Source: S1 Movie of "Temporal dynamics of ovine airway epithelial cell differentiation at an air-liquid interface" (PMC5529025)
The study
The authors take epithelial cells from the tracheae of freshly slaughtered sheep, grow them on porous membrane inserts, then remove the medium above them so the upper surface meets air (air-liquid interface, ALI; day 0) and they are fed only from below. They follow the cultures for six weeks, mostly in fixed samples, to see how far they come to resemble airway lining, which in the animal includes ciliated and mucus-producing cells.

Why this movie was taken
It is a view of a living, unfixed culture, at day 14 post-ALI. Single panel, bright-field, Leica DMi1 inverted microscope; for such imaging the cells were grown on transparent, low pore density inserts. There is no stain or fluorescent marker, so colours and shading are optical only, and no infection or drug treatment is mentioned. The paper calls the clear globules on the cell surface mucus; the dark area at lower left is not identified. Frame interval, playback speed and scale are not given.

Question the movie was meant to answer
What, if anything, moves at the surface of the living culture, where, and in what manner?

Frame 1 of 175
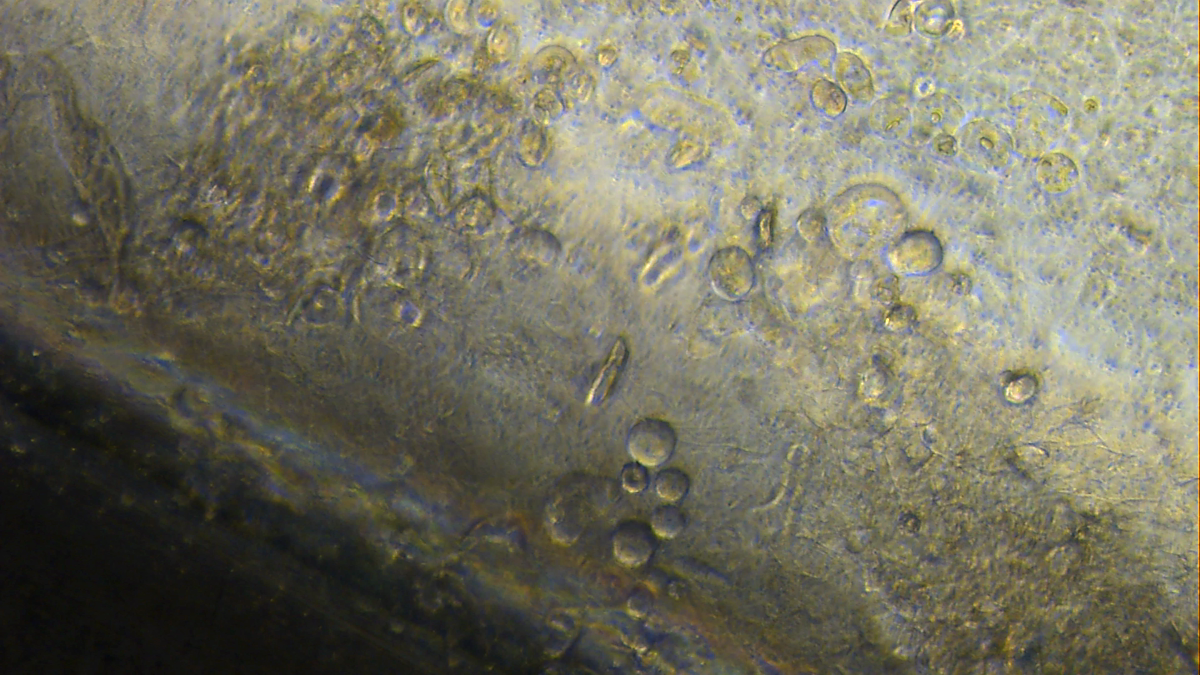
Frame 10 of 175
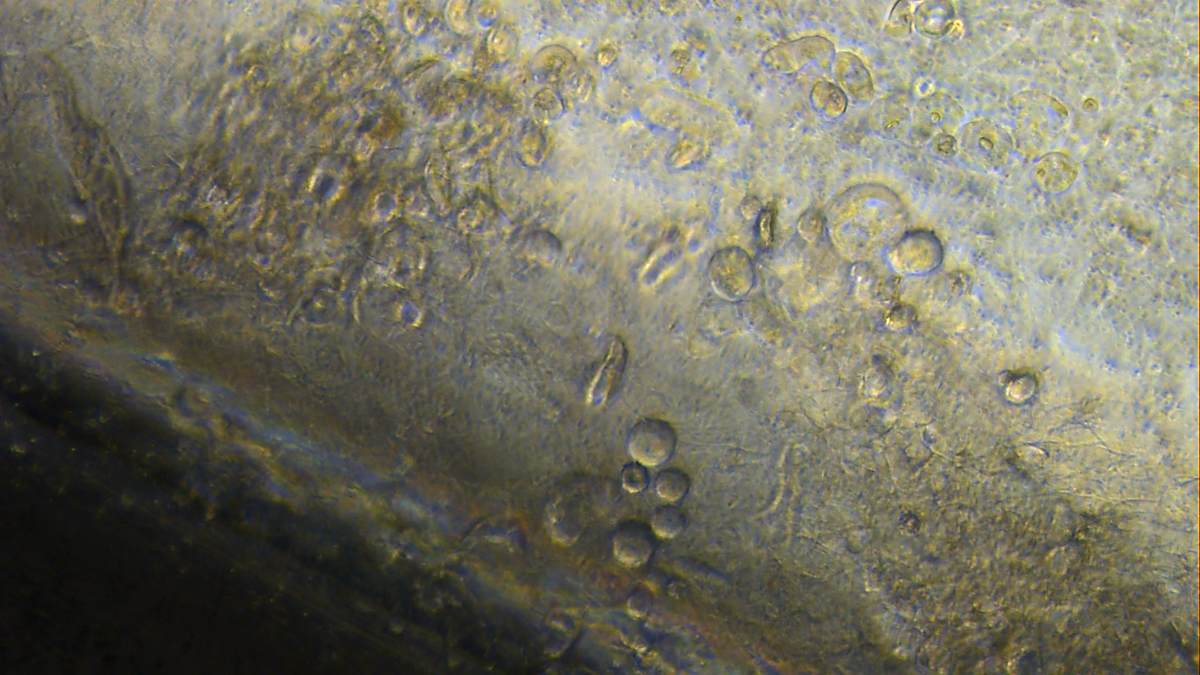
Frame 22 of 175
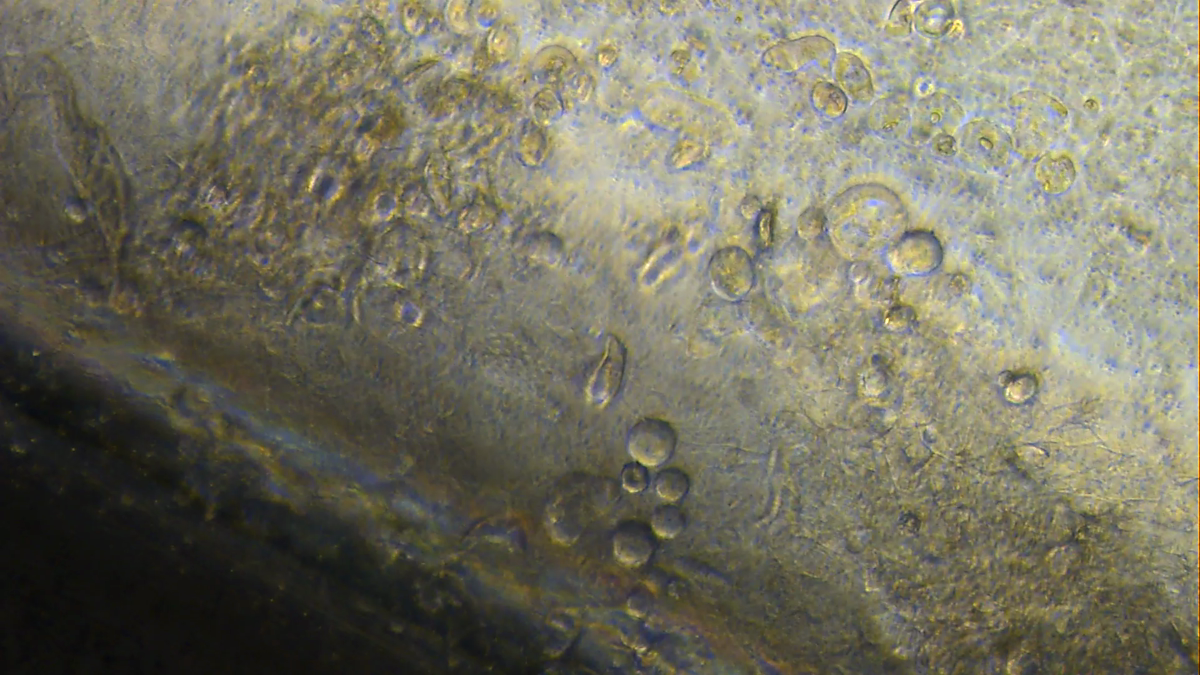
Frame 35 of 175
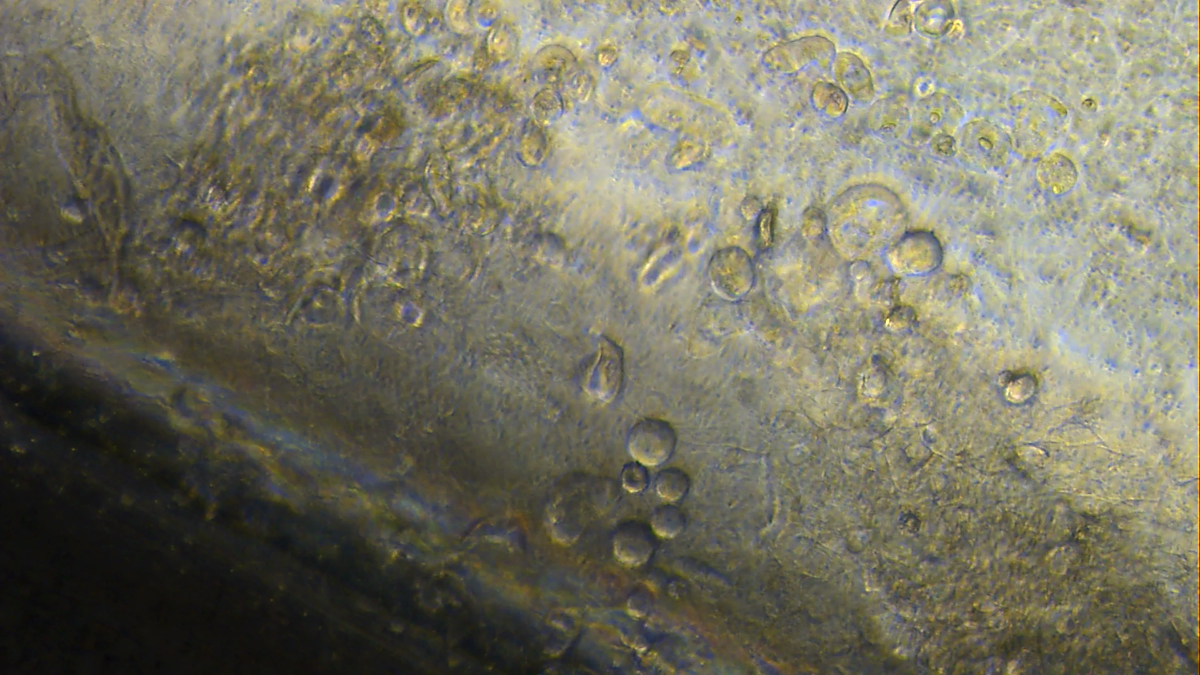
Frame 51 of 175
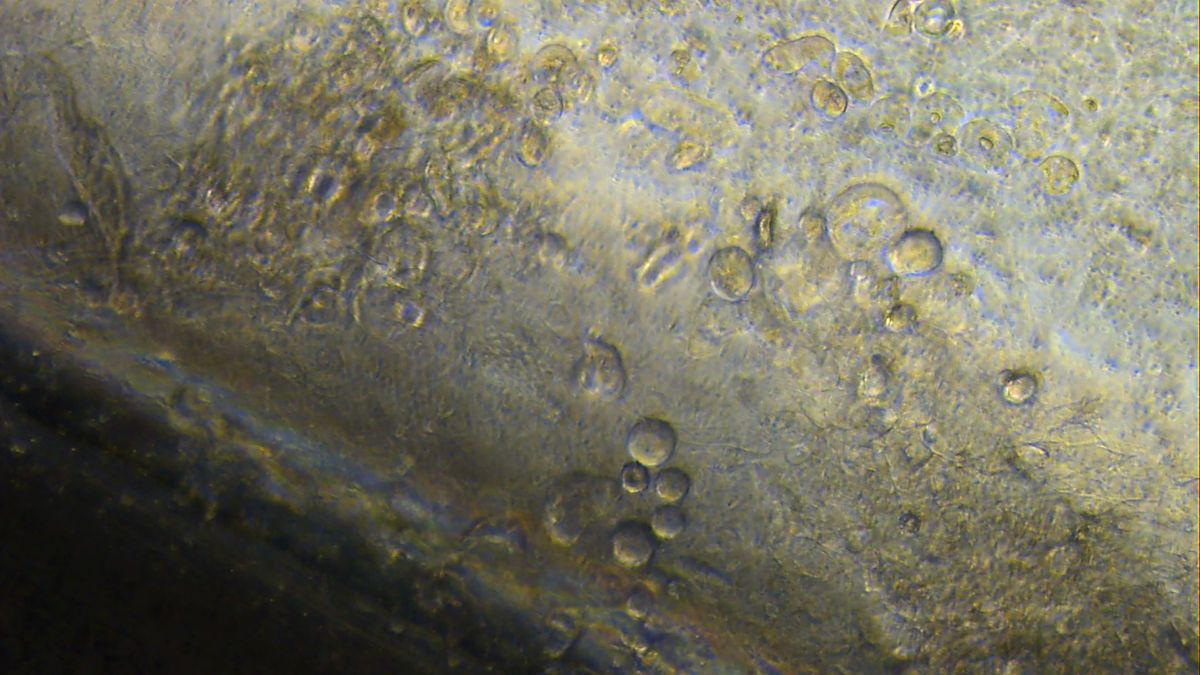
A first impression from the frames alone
A slender thread turns at a nearly even pace, which simple shear should not produce. The thread makes almost a half-turn in one sense, pivoting near its middle. Its angles in the notes (about 20° at frame 22, 50° at 51, 60° at 62, 90° at 91, 130° at 121, 155° at 150, 170° at 169) give roughly 0.8 to 1.3° per frame with no stall. In simple shear, a free slender particle is known to linger along the flow direction and flip quickly across it. An even pace therefore points to local flow dominated by rotation: a small vortex, a turning mucus film that carries the thread, or a ring of cilia under it. The notes explained the nearby body's pause by simple shear, but that does not fit the thread. The two neighbours may lie in different flow types, or the body's pause may come from a tether. A micro-swirl about one thread-length across would be a small unit of ciliary organisation, but that is inference.

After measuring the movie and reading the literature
A folded flake turns steadily on airway cells
In one movie of a living sheep-airway culture, what looked like a thread is more likely a broad, clear, folded flake turning almost in place at a nearly even pace, one object length from a strip of fast flicker that is probably beating cilia; whether a small whirl or ordinary one-sided shear turns it was not tested.

One object in one movie supports this report, and two tests the claim most needs cannot be run: there are no flow tracers and no cilia label. My flow map failed too, missing the rotation of the object itself.

The first reader saw a slender thread turning at an even pace and inferred rotation-dominated flow. The pace largely holds; the thread does not. Enlarged, the object has two ridges, a hooked end and a faint flap, about 80-96 by 38-51 px. It looks like a folded clear flake, perhaps mucus or a shed cell remnant (inference).

The turning is real. The stage is still and 0 of 2 static globules rotate. With translation free, the rate is 0.84 deg/frame, range 0.63-1.19, over 141 deg; the principal axis gives 169 deg. A uniform fit leaves 1.4 deg, the best Jeffery fit has effective aspect 1.14, and aspect 4 leaves 4.1 deg. The same method on synthetic motion recovered aspects of 1.5, 2 and 4, so strong slow-fast motion would have shown. Still, residuals exceed those of uniform controls, the rate range matches an aspect-1.5 control, and the last 25 frames are uncertain as the pivot shifts. Nearly even, not exactly even.

Evenness alone does not identify the flow. The argument required slenderness; a rounded flake turns almost evenly in simple shear. The visible aspect near 2 leans against planar shear, unless folds exaggerate the elongation.

Fast flicker, probably cilia, lies on one side: strong at x=880-1000, near background under the object. This counts against a ring of cilia beneath it and favours drive from the strip on its right, by shear or by an eddy beside the strip. Of 12 other spots measured, 4 spin consistently, all counter-clockwise; 8 are unresolved.

The contrast with the neighbouring body also falls. It is a cup-like plate that tilts between edge-on and face-on, so its pause is projection and needs no different flow or tether.

The paper cites the movie for cilia propelling mucus globules; rotation is absent from the passages read. Its figures show patchy cilia at days 12 and 15 and mucus sheets at day 42. Human cultures already show bead swirls from 10 um radius and mucus patches turning at constant angular velocity, with small swirls modelled at low ciliary density. What is left is one sheep example of a known kind, mechanism untested.

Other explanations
1) Micro-swirl or ring of cilia around or under the object (first reader): about 0.15. For: even rate, near-fixed pivot to about frame 150; swirls of 10 um radius are known in human cultures. Against: flicker under the object is near background and lies on one side; no surrounding circular flow seen, though cilia-free rotating mucus over it cannot be excluded. 
2) Rotation-dominated liquid eddy or mucus film set up beside the flickering strip: about 0.15 (part of the strip-drive case). For: fits evenness and one-sided flicker. Against: no tracers. 
3) Pinned at a point and twisted: about 0.2. For: little translation to frame 150. Against: pivot wanders later; no tether seen. 
4) Slender free thread in planar shear: <0.03. Shape is broad and controls would have shown aspect 2-4. 
5) Self-moving body: about 0.05; no beating fringe seen, not excluded. 
6) Drift, splice or compression artefact: <0.02 (0 of 2 static globules turn).
The neighbouring body's pause (1 of 1) needs no separate flow type or tether: it is a cup-like plate going edge-on, face-on, edge-on, face-on, so its screen angle is a projection of tilt.

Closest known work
Nearest: PMC5799192 (opened by passages), human bronchial ALI cultures: beads circle on domains from 10 um radius, both senses, over circularly ordered cilia; mucus patches turn at constant angular velocity. Same: near-constant rotation on an airway culture. Differs: human, tracers and beat maps; here one flake, sheep, one-sided flicker. Left as new: only one sheep instance, with no mechanism. 
PMC7242329 (opened by passages): model with localized small swirls at low ciliary density; no solid flakes. 
PMC7616087 (opened by passages): frog ciliated bundles as active vortices in the beating plane; different rotation plane. 
PMC5843276 (opened by passages): sequel in the same ovine system; no rotation in returned passages. 
PMC4975472 (not opened): simulated swirling mucus. Searches for tumbling debris over cilia gave no close match in titles and openings.

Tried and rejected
Single-ridge tracking: jumped near frame 130 as contrast flipped; its fits are not used, though it gave rates of 0.25-1.98 deg/frame. Fixed-centre registration: unreliable after about frame 150; replaced by a check. First attempt returned no output. Optical-flow vorticity/strain: gave 0.06 deg/frame for an object turning at about 0.84, so not interpretable. Beat frequency: no clean shared peak, frame interval unknown. Body angle: unusable when face-on. My first draft said neighbours spin in different senses; the a check percentiles do not support that, and it is withdrawn.

